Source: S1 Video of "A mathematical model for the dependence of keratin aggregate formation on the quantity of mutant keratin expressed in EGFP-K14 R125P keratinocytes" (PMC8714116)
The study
The authors make keratinocyte lines (NEB1 background) that stably express EGFP-tagged keratin 14, wild-type or mutant, at different ratios to the cells' own wild-type keratin 14. They examine keratin organisation and cell stiffness, and model the exchange between soluble, particulate, filamentous and aggregated keratin.

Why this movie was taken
It is the live-imaging part, made to follow keratin aggregates over time. The cells appear to be those of the related still figure, expressing EGFP-K14 R125P (a mutation linked to severe epidermolysis bullosa simplex) at about 50% ratio with endogenous K14; the caption does not name the line. No drug is mentioned for this movie. The single grey channel is EGFP-K14, which labels both keratin filaments and aggregates. Widefield DeltaVision imaging, 100x oil objective, 37°C, deconvolved. The methods state one image every 10 s for 30 min, but the file has 361 frames, so the exact timing is unsure. Scale bar 15 (unit not printed, presumably µm).

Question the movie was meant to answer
Do keratin aggregates and filaments in these cells change over time, and if so how and where?

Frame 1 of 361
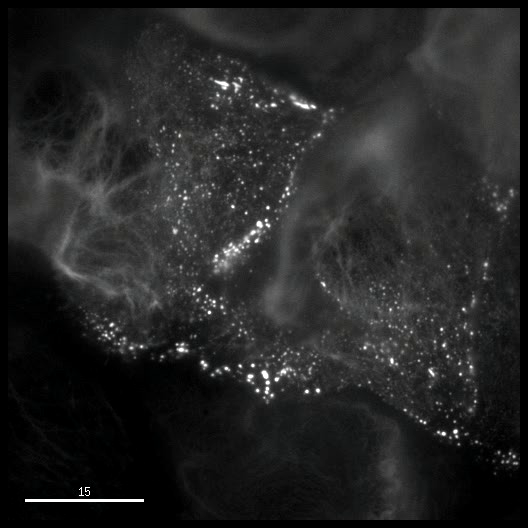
These keratinocytes are balancing two forms of the same protein, a filament network around the cell centre and granular aggregates toward the margin. Keratin 14 normally pairs with keratin 5, and the pairs assemble into filaments that resist stretch. In other epithelial cells, keratin particles form near the periphery, move inward with actin, and join the network, while subunits released elsewhere return to the soluble pool. R125P lies at the start of the rod domain, where it impairs filament elongation, so mutant-containing assemblies tend to stay as granules. The movie asks whether those granules are inert deposits or part of this turnover.

At the start both forms coexist. EGFP-K14 marks wavy bundles forming an open cage around a dark, probably nuclear, area in the left cell, and a finer mesh in the right one. Hundreds of granules fill the thin peripheral cytoplasm. The largest, about 1 µm across, crowd along free-looking edges and in a dense band near a cell border, whereas finer dots are scattered inside. That arrangement fits peripheral formation and growth, but a single frame cannot show direction. Some neighbours show only faint filaments, perhaps because they express less EGFP-K14 or lie out of focus.

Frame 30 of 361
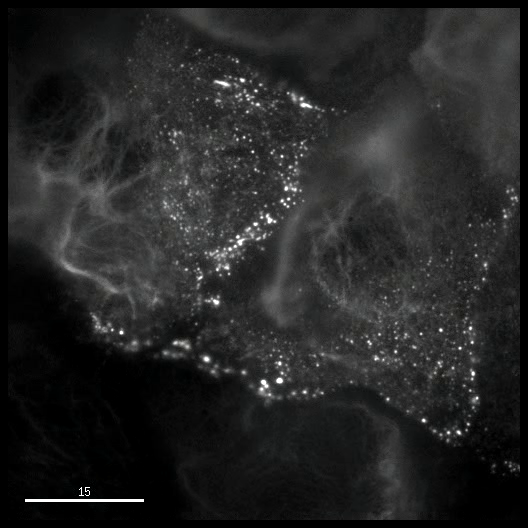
The left cell is carrying its granules inward while its filament network holds nearly still, so the granules are not inert deposits. Along the border with the right cell, dim granules keep appearing on the outer side of the dense band, brighten and slide toward the cell interior at about 0.3 µm per ten frames. The band therefore broadens and loosens, and more granules gather toward its upper end. Granules on the left cell's lower margin also move inward, at about 0.5 µm per ten frames. Granules carrying a related K14 mutation move inward in another epithelial line too, partly driven by myosin II (PMC7840912); actin isn't labelled here, so the motor is a guess. Granules below the right cell's nucleus share no direction.

Farther along the lower margin, two touching large bodies become one round body within five frames and remain one, which is probably coalescence. The loose cluster near the junction shrinks to a compact remnant and a thin file of dots. Inside the left cell some granules turn finer and dimmer, which defocus could explain as well as dissolution.

The cage around the nucleus keeps its layout, with only a lower bundle bending, probably because its bundles are cross-linked and anchored.

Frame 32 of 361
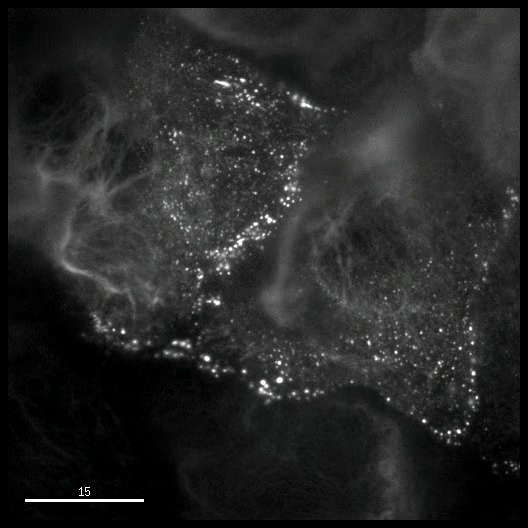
Little keratin moves over these two intervals. The main granules keep their places and neighbours along the cell border, in the small junctional cluster and along the right cell's edge, and the filament cage keeps its layout. The inward movement seen earlier must therefore build up from very small steps, since most granules persist from one frame to the next.

The lower-margin granules sharpen abruptly in the last frame as the perinuclear bundles dim slightly, which fits a small focus shift rather than new assembly. What had looked like a smeared, perhaps merging mass there is a double row of separate granules, so closely packed aggregates can sit side by side without visibly fusing. The granules probably lie in the thin cytoplasm near the substrate, below much of the cage. Granules inside the left cell look slightly crisper too, as the same focus shift would give.

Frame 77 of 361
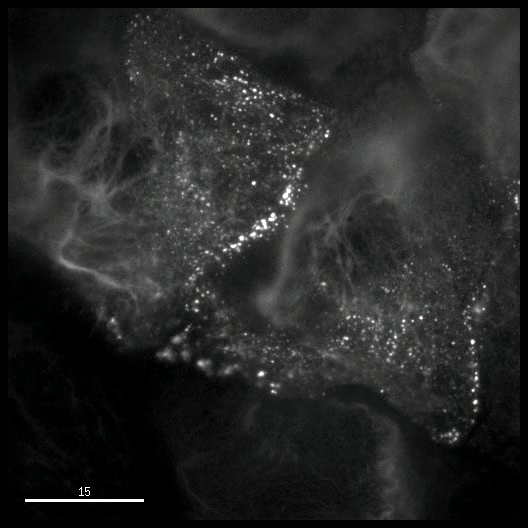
The left cell keeps pulling granules in from its edges while its filament cage barely changes, so the two forms clearly differ in mobility. Along the border with the right cell, granules still slide inward at about 0.3 µm per ten frames, but the outer limit of the band draws back by between one and two micrometres. The granules therefore catch up at an inner line that hardly moves, and the broad band becomes a tighter row with large members. Crowding explains much of this; growth or coalescence may add to it.

The same cell's lower margin empties. Its granules run inward at about 0.75 µm per ten frames and fade, so nearly all the bright ones are gone as the margin itself withdraws slightly. Dissolution on the way in fits this, though some may leave focus.

The small junctional cluster loosens and moves toward the left cell, ending as a short column of dots, so a cluster can also disperse. In the right cell, granules thin near the lower corner and brighten just below the nucleus, but those inside share no inward direction, so local growth and loss fit better than transport.

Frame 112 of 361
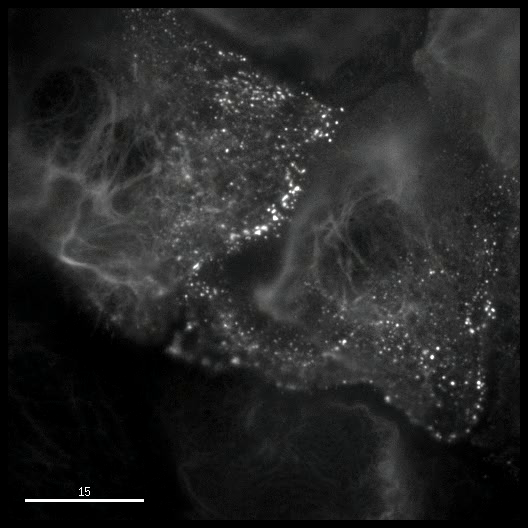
Both cells are now withdrawing from the lower side, and the granules redistribute as they do so. A dark gap opens between the left cell's corner and the right cell's tip, and the right cell's lower margin draws back by 1 to 2 µm. On the left cell's border with the right cell, granules still move inward, and the row loosens into separate clumps as its lower part thins, so tight packing is reversible.

Just below it, dots line up into a short curved file, which then shortens into one elongated bright body. That could be coalescence, although close packing below the resolution limit could look the same.

In the right cell, the single file along the outer edge breaks up while large granules appear further inside, and the clump at the lower corner gives way to granules spaced along the margin. Granules below the nucleus share no inward direction, so the large ones more likely grow or assemble locally than arrive by directed transport. The left cell's upper corner gains granules as it edges outward. Both perinuclear cages keep their layout, so no transfer of granules into filaments is visible.

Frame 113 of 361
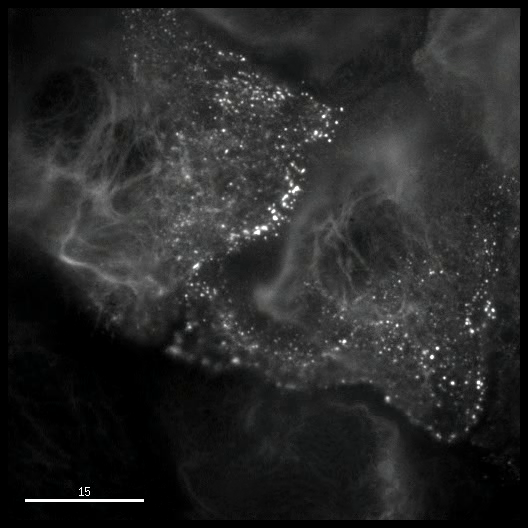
Keratin makes no visible net move over this single interval. The clumps of granules along the border between the cells keep their members and spacing, the crowded patch at the left cell's upper edge keeps its pattern, and the large granules inside the right cell stay in place. Both perinuclear cages are also unchanged. The aggregates therefore hold together from one frame to the next, and the regional rearrangements seen earlier must come from small steps adding up over many frames, as slow transport or gradual subunit exchange would produce. Exchange at constant granule size would be invisible here, so stillness doesn't mean the granules are inert.

The elongated bright body below the border row remains a single body with the same orientation. It is at least not a one-frame overlap of passing granules, but one interval can't tell a fused aggregate from several packed tightly together.

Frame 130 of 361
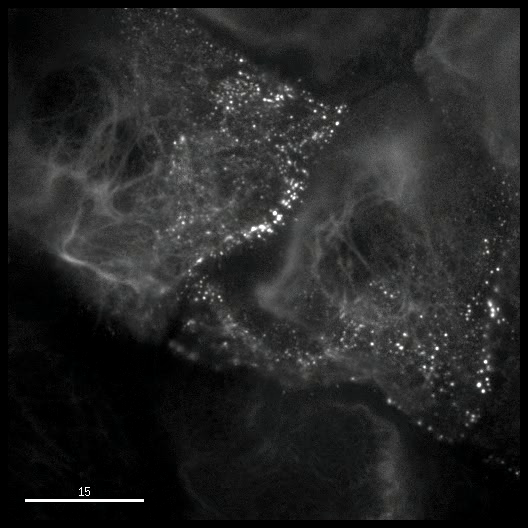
The right cell is gathering larger granules on its outer flank, while its tip and the left cell draw apart. The flank begins to edge outward, and several granules along it become larger and brighter, by growth, crowding or coalescence. Fine granules beside and below the nucleus hold their numbers, although two large ones inside the lower corner dim. At the other end of the cell, the dark gap beside the left cell's corner widens and the large granules on the lower margin blur and shrink as the margin recedes. The cell may therefore be extending on one side and withdrawing on the other.

The elongated body below the border row fades and breaks into small separate dots, so tight, reversible packing explains it better than lasting coalescence. The border clumps spread into a more continuous line as granules fill in toward the left cell's upper corner, while those already in the row keep creeping inward.

Both cages keep their overall layout. No granule visibly joins a filament.

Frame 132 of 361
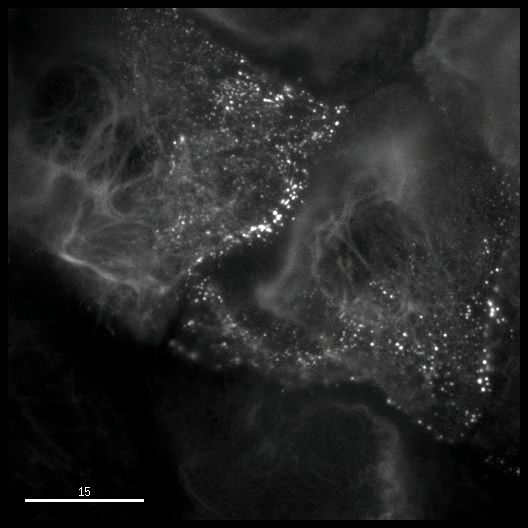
The granules stay where they are over these two intervals, so the keratin system makes no clear net move. The large granules along the border between the cells keep their order and spacing, as do the crowded patch at the left cell's upper edge and the group at the right cell's outer margin. Both perinuclear cages also keep their layout.

Fine dots inside the left cell and beside the right cell's nucleus dim in the middle frame and return in the last, to about the sharpness they had at the start. Such a joint dip in two cells fits a wavering focus, not a burst of keratin disassembly and assembly.

The cluster below the border row still appears as separate dots, which supports tight packing over fusion there. The persistence of larger granules suggests cohesive assemblies, although subunits could still exchange unseen.

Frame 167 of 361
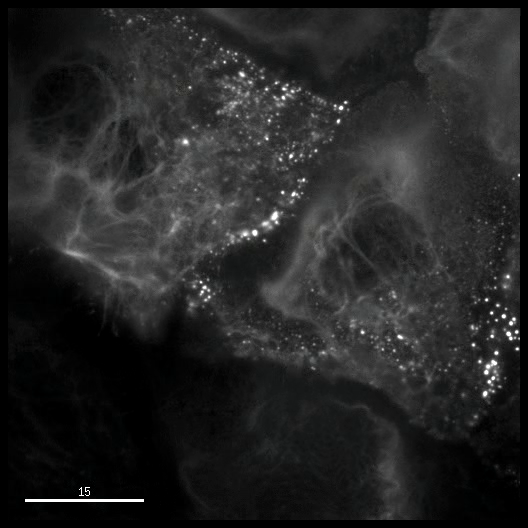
The right cell is becoming polarised, with its outer flank advancing while its tip withdraws from the junction. The flank moves outward by about 3 µm and its large granules move out with it: the upper group spreads as separate bodies, and the lower group grows step by step from a short file into a dense clump, by local growth, crowding or coalescence. At the opposite end, the tip's last large granules blur and vanish as its lower edge draws back by several micrometres, although part of that fading is probably defocus. The cage bundle facing the left cell has also begun to shift toward the flank, by up to about 1 µm, so the whole cell is probably moving that way.

Under the nucleus granules become fewer. A bright pair persists there for most of the interval, then breaks into dim dots, through dissolution or loss of focus.

In the left cell, granules appear outside the border row and slide into it, yet the row opens into gaps between clumps. Inner fine dots give way to a clearer filament mesh; conversion to filaments is possible, but a focus shift could look the same. The left cage keeps its layout.

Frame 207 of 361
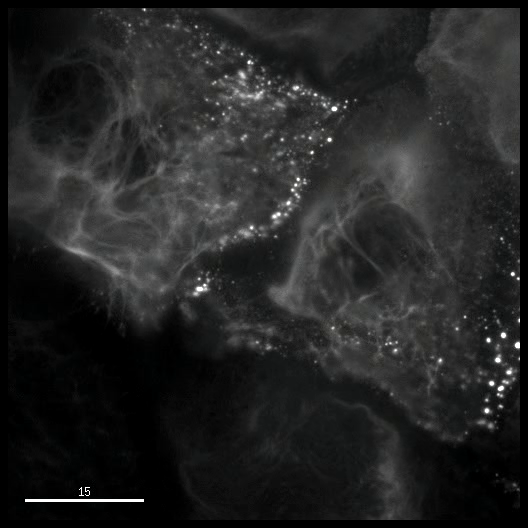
The right cell's flank granules are joining into fewer, larger bodies. The dense clump packs into closely touching granules early on; several neighbours then become single round bodies that stay single as the group opens out and drifts toward the lower corner. The number of bright bodies on the flank falls by about a third while their typical area rises by more than half, and coalescence explains this best, with growth as a possible addition. EBS-mutant K14 granules also fuse often in another epithelial line (PMC7840912).

Meanwhile the cell keeps leaving the junction: its lower margin and the cage bundle facing the left cell each shift about 1 µm away from it.

Under the same cell's nucleus, dots thin to a small group as wispy filament strands become clearer, one with a granule at its end. Mutant granules may be feeding or attaching to filaments there, but overlap at different depths could look identical.

In the left cell, granules still slide inward and the border row closes its gaps into a continuous line again, so its spacing is reversible in both directions. The small junctional cluster compacts around one bright body.

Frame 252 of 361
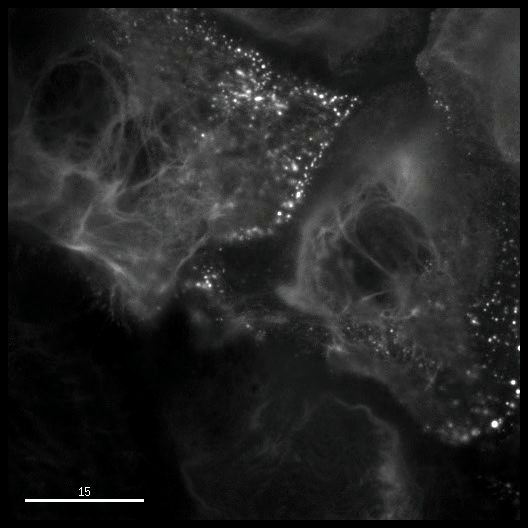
The right cell is repopulating its flank with small granules as its large aggregates move out along the margin. The large round bodies crowd against the outer edge and slide toward the lower corner over the first half. Most then disappear, some probably by leaving the field, while one very bright granule persists at that corner. Behind them, many small, separate granules accumulate on the upper flank, as fresh assembly from soluble keratin at the periphery would produce, though shedding from larger aggregates or refocusing could contribute. Fine dots also return under the nucleus after the brighter ones there fade.

The cell's opposite side keeps withdrawing: its lower margin and the cage bundle facing the left cell each move about 1 to 2 µm toward the flank. The cage keeps its form but not its place. The wispy strand below the nucleus outlasts the granule at its end.

In the left cell, granules fill the upper corner and spread inward from the border, while the lower border row shortens as that edge draws back slightly. The junctional cluster's bright body resolves into dots, favouring packing over fusion there. In a neighbour above the right cell, a short arc of granules appears at the edge and runs inward, so the left cell isn't alone in this transport.

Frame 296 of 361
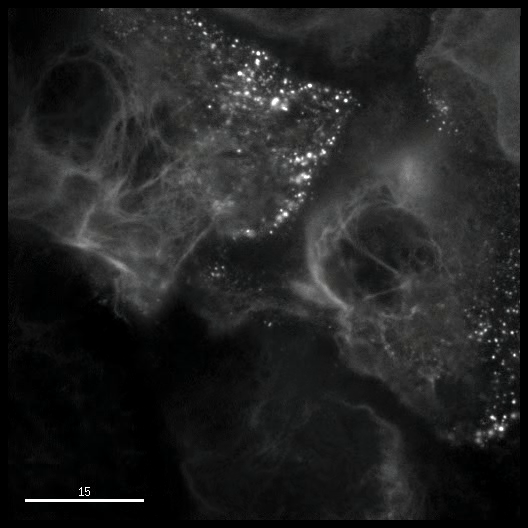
The right cell's filament cage remodels strongly as it continues to move away from the left cell. Its side facing that cell shifts inward by about 2 µm beside the nucleus and by up to about 5 µm lower down, and diffuse filaments there sharpen into one strong curved bundle around the nucleus. Contraction of a withdrawing rear or lateral bundling would explain this, with some help from focus. Below the nucleus, fine dots fade as wispy strands become clearer. Granule incorporation is possible, but no dot can be followed into a strand.

At that cell's lower corner, the very bright granule persists for over half the interval, then gives way to several smaller ones while small granules multiply on the lower flank. Large aggregates therefore seem able to fragment or loosen, although new focus could resolve a packed group.

In the left cell, granules keep sliding in from the border and the row thickens inward into clumps, while its upper edge moves out by about 1 µm. A larger body gathers in the upper patch, by coalescence or packing. The junctional cluster dims progressively to a few dots, through dissolution, dispersal or defocus. The left cage keeps its layout.

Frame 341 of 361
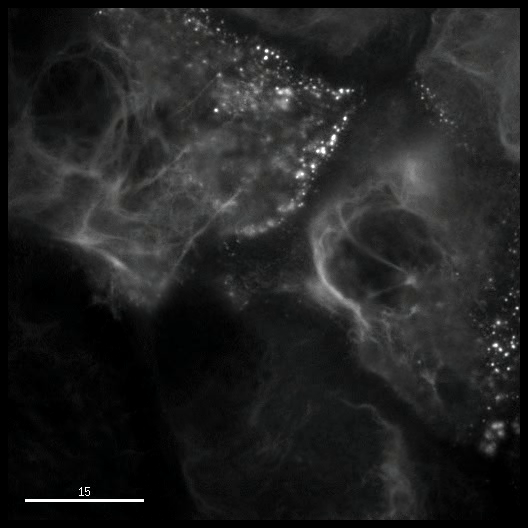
The left cell again packs its granules against the border with the right cell, while the right cell continues to withdraw from the junction. The clumps that had thickened inward draw out into a tight row by mid-interval, then partly loosen, so this packing is still reversible. Border granules still slide inward, so the row's density probably reflects arrival, inward flow and loss together. The larger body in the upper patch gives way to a hazy group of dots, which favours packing or defocus over lasting fusion.

At the junction, the small cluster first spreads into many fine dots, then fades. A bright spot appears just below it and disappears within the interval, so some keratin particles are short-lived there, through dissolution, transport or loss of focus.

The right cell's tip and faint strands draw back from the junction as its curved perinuclear bundle stays strong, consistent with contraction. The left cell's straight bundle near the junction becomes clearer and appears longer, perhaps under tension. At the right cell's lower corner, granules gather into a compact group of rounded, blurred bodies, while small flank granules thin. No granule visibly enters a filament.

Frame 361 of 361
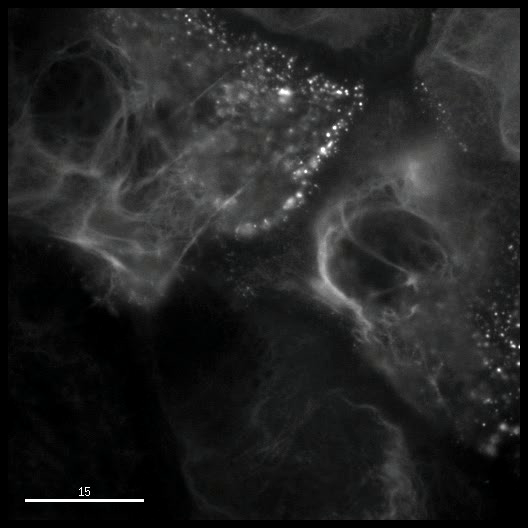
The left cell is gathering its granules again, in the upper patch and along the border with the right cell. The hazy group in the patch condenses by mid-interval into one bright body that lasts to the end; coalescence and tight packing look alike. The upper border row draws into a near single file, while the lower row separates into a few rounded clumps, and small granules spread into the cell's outer corner.

On the right cell's flank, most prominent granules dwindle and only smaller ones remain conspicuous, without a clear rise in their number, through dissolution, loosening or defocus. Its curved perinuclear bundle shifts slightly inward and looks more diffuse, but the cage persists.

Overall, these aggregates are dynamic. They appear at the left cell's edge, move inward, pack, sometimes merge and disappear, mainly in peripheral cytoplasm. The left cage keeps its layout, whereas the right one shifts with its cell and is bundled late. The movie doesn't directly show granules entering filaments, and soluble exchange remains inferred.

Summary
Keratin 14 normally pairs with keratin 5 to build stress-bearing filaments. Here EGFP-K14 occurs in two forms, perinuclear filament cages and granules in thin peripheral cytoplasm. If these cells carry R125P, impaired filament elongation probably explains the granules. Times are given as frames because the interval is uncertain (30 min total, or about 60 min at 10 s per frame).

The left cell runs an inward conveyor. Granules appear dim at its border with the right cell, brighten, slide inward at about 0.3 µm per ten frames (roughly 0.2 or 0.35 µm/min, depending on the interval) and slow or vanish at a row that hardly moves. The row tightens and loosens repeatedly (frames 77–361). Its lower margin sends granules in faster and is nearly empty by frame 77.

The right cell becomes polarised. Its lower margin and tip withdraw from about frame 77 to the end, its flank advances from about frame 112, and its cage follows from about frame 130, by 5 to 9 µm on the side facing the left cell. Granules become concentrated on the flank, where neighbours merge into fewer, larger bodies (frames 167–207), and small ones later reappear (frames 207–296). The trailing filaments sharpen into a strong curved bundle (frames 252–361).

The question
Yes, both forms change. Aggregates move, pack and change in number, mainly along cell borders and in peripheral cytoplasm. Directed inward transport is seen at the left cell's edges and in a neighbour, but not below the right cell's nucleus, where granules show no common direction. Actin flow with myosin II is the likely driver, as shown for EBS-mutant K14 granules elsewhere (PMC7840912); actin isn't labelled here. Some apparent fusions come apart again (frames 130, 252 and 341), but others stay single for tens of frames (from frame 5 and frames 167–207), so packing and probable coalescence both occur. Filaments change more slowly: the left cage keeps its layout, and the right one shifts and is bundled. Dissolution and new assembly cannot be fully separated from focus change, which wavers from frame to frame, and no granule is seen entering a filament. Other R125P recordings describe particles that disappear within minutes, some apparently merging with filaments, and are rare in wild-type cells (PMC7177522). Without a wild-type comparison, this movie cannot show which behaviours the mutation causes.

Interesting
1. The right cell carries its granules on the advancing flank and its thickest bundle on the withdrawing side. Neighbouring cells stay still, so this isn't stage drift. Migrating keratinocytes also have thick keratin bundles along the retracting part and finer keratin toward the front (PMC7067805). Sure of the movement, moderately sure that polarity sorts the keratin; cell thickness could contribute. Test with wider-field 3D imaging, an actin marker and Rac inhibition.

2. Granules sometimes merge and sometimes pack and separate. Size, contact time or local flow may decide which. Fairly sure of both outcomes, unsure of the cause. Test with fast super-resolution imaging and photoconversion of single granules, watching for mixing.

3. The left cell's bundle beside the junction, a curved line at frame 207, becomes straighter and longer by frame 361 as the right cell withdraws. It may be bearing tension. Sure of the straightening, tentative about tension. Test with laser cutting to look for recoil, and with myosin inhibition.

